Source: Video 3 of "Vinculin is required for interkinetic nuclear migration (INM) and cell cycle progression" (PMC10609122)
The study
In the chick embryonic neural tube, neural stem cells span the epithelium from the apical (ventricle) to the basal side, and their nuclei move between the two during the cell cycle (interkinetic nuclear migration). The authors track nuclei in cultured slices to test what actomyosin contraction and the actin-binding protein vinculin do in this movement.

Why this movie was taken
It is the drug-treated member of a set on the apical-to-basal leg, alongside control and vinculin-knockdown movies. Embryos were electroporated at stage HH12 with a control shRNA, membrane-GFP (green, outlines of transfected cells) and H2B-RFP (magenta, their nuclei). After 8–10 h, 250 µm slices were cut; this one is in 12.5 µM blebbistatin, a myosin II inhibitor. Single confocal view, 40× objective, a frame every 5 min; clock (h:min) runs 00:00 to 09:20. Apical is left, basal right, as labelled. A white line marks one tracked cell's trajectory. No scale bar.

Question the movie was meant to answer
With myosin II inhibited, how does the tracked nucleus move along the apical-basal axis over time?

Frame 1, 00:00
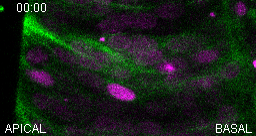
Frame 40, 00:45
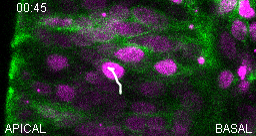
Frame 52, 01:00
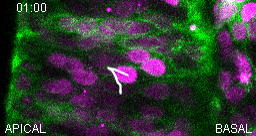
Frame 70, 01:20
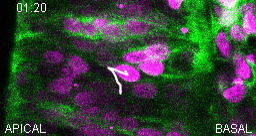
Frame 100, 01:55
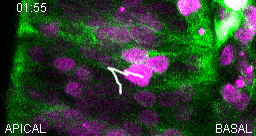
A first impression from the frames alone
Two labelled nuclei seem to converge apically on the tracked nucleus, forming a head-on cluster that then stalls. Frames: at 00:15 two H2B nuclei lie basal to the tracked nucleus. By 00:30-00:45 the nearer one appears alongside it. The farther one is successively closer at 00:30, 00:45 and 01:00, having covered roughly two nuclear lengths, then holds its place at 01:15-01:20. The tracked nucleus moves much less apically and stalls once the three touch. The basal edge also shifts apically, but apparently by less than these nuclei, so drift alone may not explain it. Inference: fast apical traffic may survive blebbistatin, and the tracked nucleus may be stuck in a local traffic jam, an alternative to direct loss of myosin force. Refocusing changes brightness between these frames, so identity is uncertain.

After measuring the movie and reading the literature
One nucleus drifts apically; no traffic jam shown
In one drug-treated slice a labelled nucleus moves inward by about one nuclear length or more beyond the movement of the tissue edge and meets the tracked nucleus, but one encounter seen in a single focal view does not show that it blocks the tracked nucleus.

What cannot be tested comes first: the movie is one focal view, so depth and identity are unproved, and there is one encounter in one slice. A jam would need many cells, in depth, with local density; that was not possible here.

The first reader saw two nuclei converge apically on the tracked nucleus under blebbistatin and stall with it. One of the two can be followed plausibly at 5-min steps: it moves 45 px apically from 0:15 to 1:00. The basal edge in its rows moves 18 px the same way. My first estimate from unmasked blocks put local tissue motion at 21-29 px, but one of those blocks partly held the nucleus. With the three labelled nuclei masked out, surrounding tissue moved only between 13 px basally and 11 px apically, and the method recovered a synthetic shift. The tests disagree, leaving an excess of 16-40 px, about one nuclear length or more. So part of the observation stands: drift alone does not account for it.

The second nucleus jumps 26 px in ten minutes while its brightness changes, and in one step both shift by the same 13 px. Shear, refocusing or a swap is possible.

At the Methods' pixel size, not verified for this file, the excess is 0.11-0.28 um/min. The paper's drug-treated directional velocities reach about 0.17 and its control median is about 0.3, but those are whole-track averages. Fast traffic is neither shown nor excluded. What drives the nucleus is untested.

The jam is the weak part. The tracked nucleus makes no basal headway before contact, moves basally into it (partly, perhaps, a focus effect, since a neighbour shifts too), pauses for about 20 min, then advances again while overlapping a nucleus in projection. The authors' own mark at 1h30 lies on the more basal of the overlapping pair. In favour of a jam, a labelled nucleus remains against its basal side for hours. Against it, none of five other movies demonstrably shows blocking, and clusters form without the drug too.

The paper already plots apical drift under the drug (Fig 5H), and a reviewer noted an apical mover in the other blebbistatin movie and asked about compression, which the authors rejected; I could not link that nucleus myself. The paper explains the apical-to-basal block by lost pressure from other nuclei. Norden et al. report residual stochastic movement but no rapid apical migration under myosin inhibition, and crowding is established elsewhere.

Conclusion: a partly confirmed convergence, with ordinary residual movement of one nucleus as the likeliest cause, and no support for a jam. What is left as new is one undescribed encounter.

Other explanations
1) Tissue deformation plus refocusing explains nearly all of F's shift (about 20%). For: basal edge -18 to -20 px; unmasked blocks -21 to -29; abrupt frame changes at 0:10-0:15 and 0:55-1:00. Against: the masked flow test and the residual against both edges.
2) Identity swap through focus: about 30% for N, about 15% for F. For: N's 26 px jump; F's brightness swings. Against for F: consistent shape and small steps.
3) A local jam stops T (about 6%). For: near-stillness at 1:00-1:20 on contact, and a labelled nucleus stays against T's basal side to about 6:35 (a check and the movie sheets). Against: T makes no basal headway at 0:15-0:45, before contact; it advances after contact overlapping another nucleus, which suggests different depths; the authors' dot at 1h30 puts it level with or basal to a cluster member; clusters also form without the drug.
4) Centroid noise: rejected for F (45 px against a few px). These probabilities are for overlapping causes and need not sum to one.

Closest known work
Nearest: PMC10609122 (source; opened): same tissue and drug, reduced but non-zero apical movement, neighbour-pressure account. Left as new: only an undescribed single encounter.
PMC2791877 (Norden 2009; passages opened): zebrafish retina; under blebbistatin (100 uM) or BDM no rapid apical migration but some stochastic movement; nudges by neighbours suggested. Differs in species and dose.
PMC7538155 (Azizi 2020; passages opened): whole-population evidence for crowding in basalward spread, with drift corrected; no blebbistatin passage returned.
PMC4309187 (review; passages opened): nuclear traffic and crowding in the ventricular zone, mainly subapical.
Not opened, leads only: PMC8652271, PMC8356022. Spear and Erickson 2012 (chick, apical migration attributed to tubulin) known only through the source's citation.

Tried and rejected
My first reading, that about half or more of F's shift is tissue motion, is withdrawn: masking out the labelled nuclei reduced local tissue motion to +13 to -11 px, and one unmasked block partly contained F.
Cross-movie flow gave a -30 px median for the main movie against -7 to +5.5 elsewhere, but its blocks included F, so it does not show that tissue deformation was larger here; not used.
Automatic tracking in five movies has a 10 px linking limit and breaks F at its 13 px step; no null for F.
Centroid fits for N after 0:55 and the low neighbour after 1:10 jumped to brighter nuclei and were discarded. Edge positions in rows 65-117 are noisy in places. Pixel scale unresolved: 0.31 um/px in Methods, about 0.49 from the figure bar.

